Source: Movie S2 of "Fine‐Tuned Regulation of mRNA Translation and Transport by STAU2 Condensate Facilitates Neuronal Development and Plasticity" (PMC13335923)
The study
The authors examine how STAU2, a double-stranded RNA-binding protein, assembles into granules, and how these granules relate to the transport and translation of messenger RNA in rat hippocampal neurons. Part of the work uses purified protein in a test tube, with no cells.

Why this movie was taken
It belongs to tests of which kinds of molecular interaction matter for STAU2 droplets. Recombinant human STAU2 made in E. coli forms droplets in buffer (10 µM protein in the matching figure). A reagent is then added to pre-formed droplets: most likely 1 M NaCl buffer, which interferes with electrostatic interactions. The file has no descriptive caption, so the companion treatment, 1,6-hexanediol (used against hydrophobic interactions), or use of a STAU2 fragment cannot be excluded. Single panel, differential interference contrast (DIC), grey, no fluorescent marker. 21 frames; the printed clock runs from 00:00 to 01:40, probably min:s, so about 5 s per frame. Scale bar probably 10 µm, as in the matching figure.

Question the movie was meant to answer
Does the added reagent affect the pre-formed droplets, and if so, how and how quickly?

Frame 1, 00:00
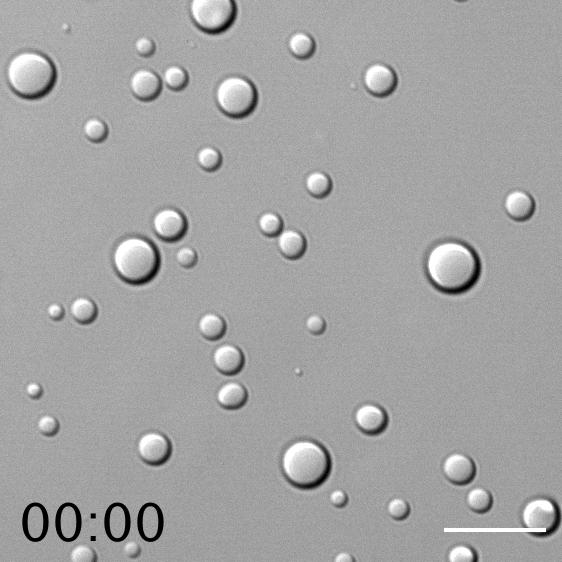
Purified STAU2 has separated here into protein-dense droplets surrounded by a dilute solution of the same protein, with no cells or neuronal machinery present. In neurons, STAU2 uses its double-stranded RNA-binding domains to bind structured mRNAs and works in transport granules. This simpler system asks how far the protein's own contacts can drive assembly. Such condensates generally persist through many weak, short-lived bonds, with molecules constantly exchanging between the dense and dilute phases. A reagent that weakens the essential bonds should raise the concentration of protein that stays dissolved, so droplets would lose material and shrink. High salt, the likely treatment, would screen attraction between charged residues; hexanediol would instead weaken hydrophobic contacts.

At 00:00 the condensed phase looks intact. The droplets are round and smooth-edged, as surface tension would make a liquid, and their strong DIC relief indicates an interior optically denser than the buffer, consistent with concentrated protein. They range from under 1 to about 5 µm across if the bar is 10 µm, probably reflecting different histories of growth and fusion. Some neighbours lie close or touch yet remain distinct, but one still frame cannot show whether they can fuse, nor whether the reagent has already reached them.

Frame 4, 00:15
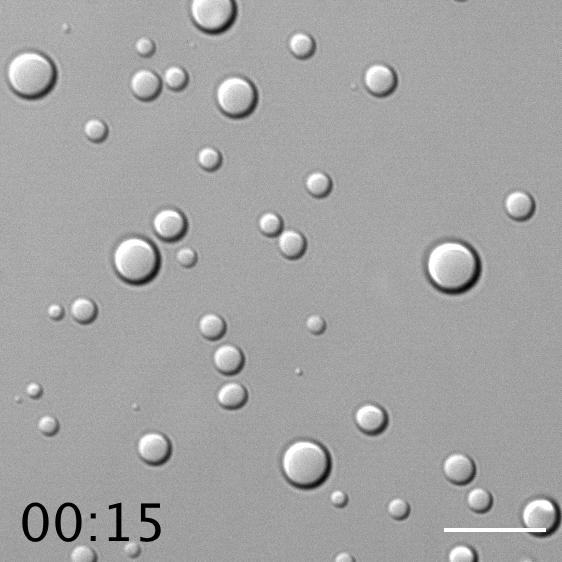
The STAU2 condensates keep their outlines, but their protein-dense interiors are already losing optical contrast. Droplets of all sizes and on both sides of the field lose about 6% of their DIC relief in the first 15 s, while their diameters change by about 1% or less. Their edges stay equally sharp, so focus loss is unlikely. In the paper's companion movie of droplets that persist for over 7 min, settled droplets typically change by less than 5% in 30 s. The reagent has therefore probably reached these droplets at or before the start. Water may be replacing protein in the dense phase, or a denser buffer may be reducing the refractive difference; flattening on the glass could add a little.

The droplets stay in place, although free micron-sized bodies in water would visibly jiggle by Brownian motion, so they are probably stuck to the glass. Two tiny specks appear among them by 00:15, most likely small condensates settling from above rather than new ones forming.

The closely apposed pair remains separate, but adhesion could prevent the contact needed for fusion. My earlier "round" was too general: a few droplets are slightly oval and stay so, through either surface pinning or slow relaxation, so their fluidity remains unproven.

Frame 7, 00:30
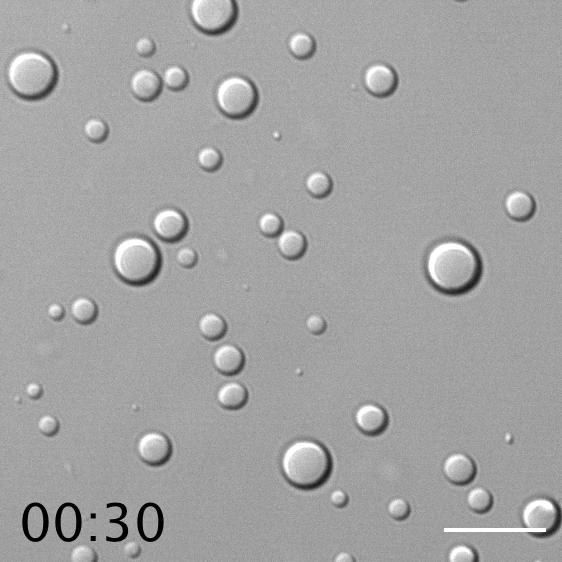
The attached STAU2 condensates still look whole at 30 s, yet their interiors continue to pale, and faster than before. Droplet relief is down by about 16 to 18% from the start, against 6% at 15 s. The fall is nearly uniform from one side of the field to the other, and at least as strong in small droplets as in large ones. None has shrunk or fused; the largest are 2 to 6% wider, while small ones keep their diameter. Gradual exchange of protein for water fits this, as does a change in the buffer's refractive index, so loss of STAU2 is likely but not proven. Small droplets persist beside large ones, so protein transfer from small to large (Ostwald ripening) is not visible here.

New droplets also arrive from solution. Blurred bodies drift above the focal plane, and at least two sharpen into submicron specks by 00:30, one of them among the larger droplets in open buffer. This supports arrival from above rather than new nucleation at the surface. Droplets this small sink slowly, so Brownian motion probably carries them much of the way before the glass captures them; gentle flow could contribute. The oval droplet in the row of three keeps its shape, leaving pinning or slow relaxation unresolved.

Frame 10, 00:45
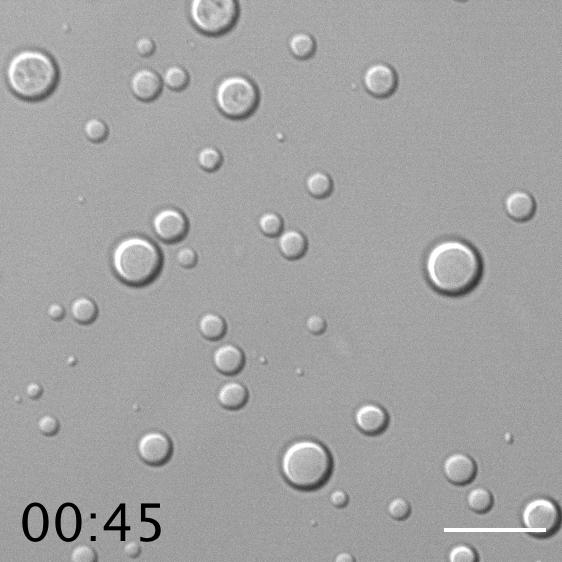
The STAU2 condensates have now begun to break up internally, after 40 s in which their contrast fell while they stayed smooth. By 00:45 several large droplets on one side of the field have mottled interiors. The droplet cut by that edge showed a faint trace at 00:40, while equally large droplets farther away remain almost smooth. This order suggests a stronger or earlier dose of reagent on that side. Droplets throughout the field have lost about a third of their relief, with little difference between sides, so some change reached all of them before the mottling.

The mottling is probably buffer-rich pockets separating within the dense protein. If the reagent weakens STAU2 contacts faster than protein and water can re-equilibrate across a wide droplet, solvent could demix internally; small droplets, with short diffusion paths, could adjust without visible pockets. The largest droplets are about 4 to 9% wider than at the start and the small ones unchanged, so my expectation of shrinkage, smallest first, does not fit so far. Water entry could swell the large ones, but spreading on the glass would also widen them. The overall paling suggests dilution of the dense phase, although a reagent that raises the buffer's refractive index would also lower contrast. None of this separates salt from hexanediol.

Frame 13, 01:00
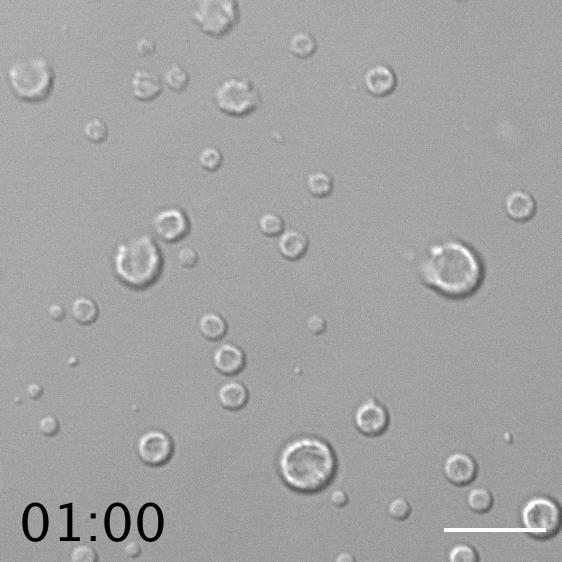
The STAU2 condensates are coming apart from within, and the largest are rupturing. The internal mottling spreads across the field between 00:45 and 01:00, and the first-affected side stays furthest ahead, supporting a reagent gradient arriving from there. Buffer-rich pockets probably grow and merge, leaving a dense rim around a dilute core. The two largest far droplets widen slightly as they mottle, then by 01:00 one has burst on one side and is spilling material. A droplet nearer the source opened at 00:55, and the earliest responders are now faint and ragged.

These openings do not round up within 5 s, so surface tension has probably fallen, or the rim is partly gelled. Medium droplets also hollow, so my idea that short diffusion paths spare them holds, at most, for the smallest, which mainly fade. A few specks disappear, through dissolution or drift. The bud on one oval droplet at 00:50 could be expelled protein or a captured speck.

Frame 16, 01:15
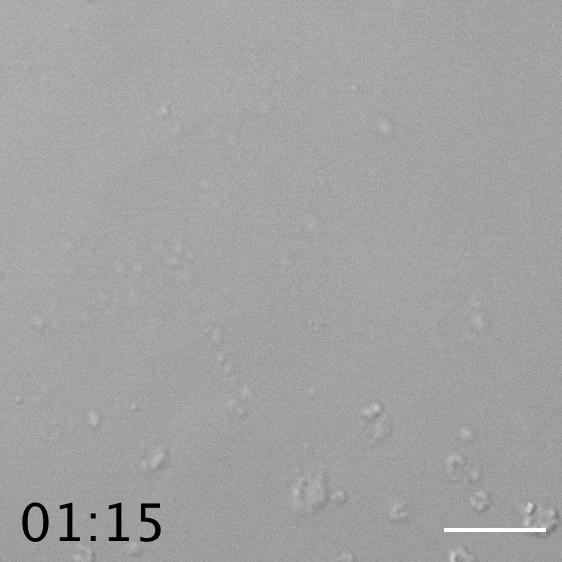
The STAU2 condensates are now dissolving across the field, and the loss sweeps away from the side where the reagent seemed to enter. Droplets near that side are almost gone by 01:10; by 01:15 only remnants persist, mostly on the far side. The row of three goes from hollow rings to lumpy clusters to faint specks in 15 s without first shrinking much, so the dense network probably breaks into fragments whose protein then disperses. The largest far droplet does contract before falling apart.

Position now predicts survival better than size: small far droplets outlast big near ones, and some become ragged too, so small size does not prevent internal breakup. Several large remnants shift a few microns away from the source, suggesting weakened adhesion plus flow. Some tiny specks stay sharp in place, arguing against focus loss. Such rapid loss suggests reversible contacts rather than a hardened gel, though dilution by the added buffer could contribute.

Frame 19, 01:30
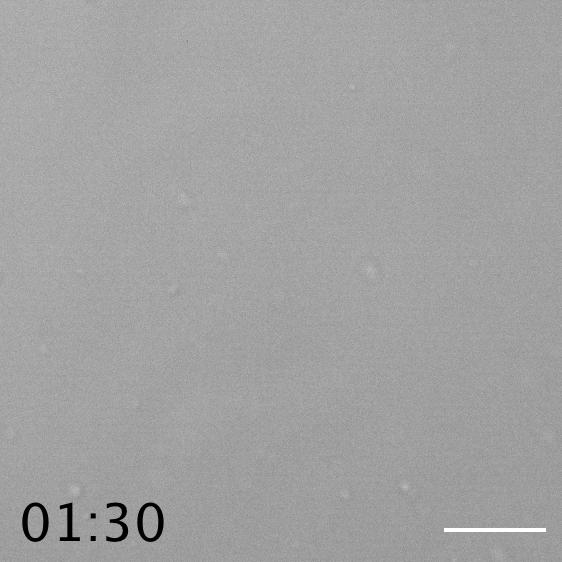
The dissolution of the STAU2 condensates is now essentially complete: the dense phase has almost entirely returned to solution. On the far side the last of the loss falls between 01:15 and 01:20, when the remnants there, including the largest, fade to faint smudges. These smudges move only a few microns away from the source, so flow may have carried remnants at the edge out of view but cannot explain the loss farther in. No shells or collapsed skeletons remain attached, which weakens the gelled-rim idea.

After 01:20 only sparse specks are left. Several drift mainly away from the source at roughly 0.3 to 1 µm/s, which supports flow and suggests they are unattached. One tiny speck stays fixed. Another, a submicron body that had settled at 00:15 and outlasted far larger droplets, fades in place; it was probably a small condensate stuck to the glass, though debris cannot be excluded.

From the first clear mottling to a nearly empty field takes about 40 s, but contrast had been falling since the start, so the whole process lasts at least 80 s. That fits high salt disrupting the electrostatic contacts STAU2 needs, but without a buffer-only control, dilution or hexanediol could look similar.

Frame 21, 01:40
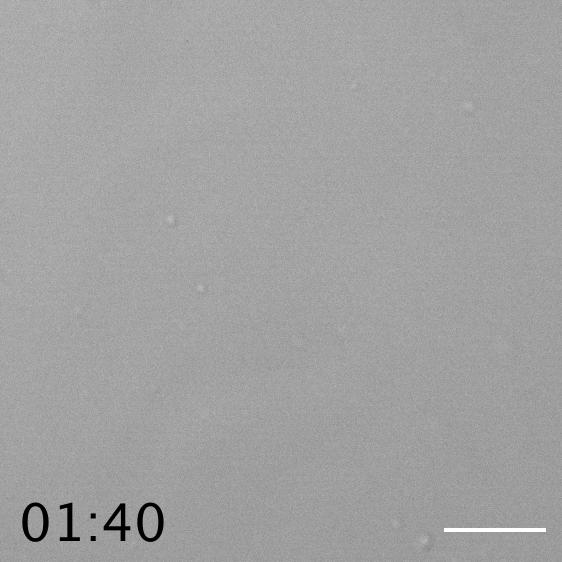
The STAU2 condensates stay dissolved: no droplets re-form between 01:30 and 01:40, so under these conditions the protein evidently remains in the dilute phase. A steady end state would mean the added reagent has raised STAU2's saturation concentration, lowered the total protein below it by dilution, or both.

A few submicron specks remain. Those that can be matched most clearly move about 1 to 3 µm per 5 s, still largely away from the source but with sideways wander, so the flow has probably slowed and Brownian motion contributes more. One sharpens while hardly moving sideways, as if changing depth. They could be resistant aggregates, surviving condensate fragments or debris. The tiny fixed speck persists.

The movie shows that these pre-formed droplets lose contrast from the start and disappear about 40 s after the first visible mottling. If the reagent is 1 M NaCl, this fits reversible electrostatic contacts holding STAU2 together; reassembly after salt removal was not tested, and neuronal granules also contain RNA and partner proteins.

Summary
Purified human STAU2 forms protein-dense droplets without RNA or other neuronal proteins being added. Such droplets generally persist through many weak, exchanging contacts, so weakening those contacts should return protein to solution. The STAU2 droplets keep their outlines until about 00:40, but their optical contrast falls from the start: by about 6% at 00:15, 16–18% at 00:30 and a third at 00:45, nearly uniformly across the field. Reagent has therefore probably arrived by 00:00. The droplets probably adhere to the glass while small ones settle from above. At 00:40–00:45 large droplets on one side become mottled, and the breakup sweeps across the field, reaching the far side about 10 s later. By 01:00 the dense phase has hollowed from within, probably as buffer-rich pockets grow and merge, and some large droplets have ruptured while the smallest mainly fade. By 01:15 only ragged remnants persist, mostly on the far side, and by 01:20 almost all have gone. No droplets re-form by 01:40. The condensates thus pale first, then fail by internal breakup and dispersal, rather than by steady shrinkage from the edge.

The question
Partly answered. The pre-formed STAU2 droplets clearly dissolve. The frames at 00:00–00:35 show outlines holding while contrast falls, so they are not an untreated baseline; 00:45–01:00 show mottling, hollowing and rupture, 01:15 the fragments, and 01:20–01:40 the nearly empty field. Loss takes about 40 s from visible mottling and at least 80 s from the first fading; the time since reagent addition is unknown because the addition itself is not seen. Local flow may remove some remnants, but droplets break up and fade in place first. If the reagent is 1 M NaCl, the result supports electrostatic contacts as necessary for assembly. A companion movie shows similar mottling and complete loss, perhaps under the other treatment, so the breakup pattern cannot identify the reagent. In another, settled droplets persist for over 7 min, which argues against spontaneous loss. The movie alone cannot exclude hexanediol or dilution, shows no buffer-only addition, and does not test reversibility.

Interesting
Internal hollowing precedes loss. STAU2 may demix inside large droplets when conditions change faster than protein can escape; the smallest show no clear pockets. Droplets of DNA cut by enzymes also form vacuoles in their larger members, and these grow and pop, though over minutes (PMC10275875). I am confident of the hollowing, moderately of the cause. Imaging labelled STAU2 in three dimensions, with fast versus slow salt ramps, would test it.

Large droplets widen before rupturing, the two largest far ones by about 13%, while small ones do not. Water entry could swell a weakened network, but spreading on glass or changed optical contrast could look similar; vacuole growth does swell DNA droplets (PMC10275875). Confidence is moderate for the widening, low for the cause. Confocal volume measurements on passivated glass would distinguish these.

Contrast falls everywhere before breakup starts at one side. Protein could be leaving all droplets while pockets need a higher reagent dose, or the first change could be only in the buffer's refractive index. I am sure of the fading, unsure of its cause. Fluorescently labelled STAU2, unaffected by refractive index, would decide.

Closely apposed droplets remain separate here, yet in the persisting companion movie some touching droplets merge over a minute or more and then fail to round up. STAU2 is therefore probably able to flow, slowly or against strong pinning to glass. Optical-tweezer fusion and photobleaching recovery would separate viscosity from adhesion.

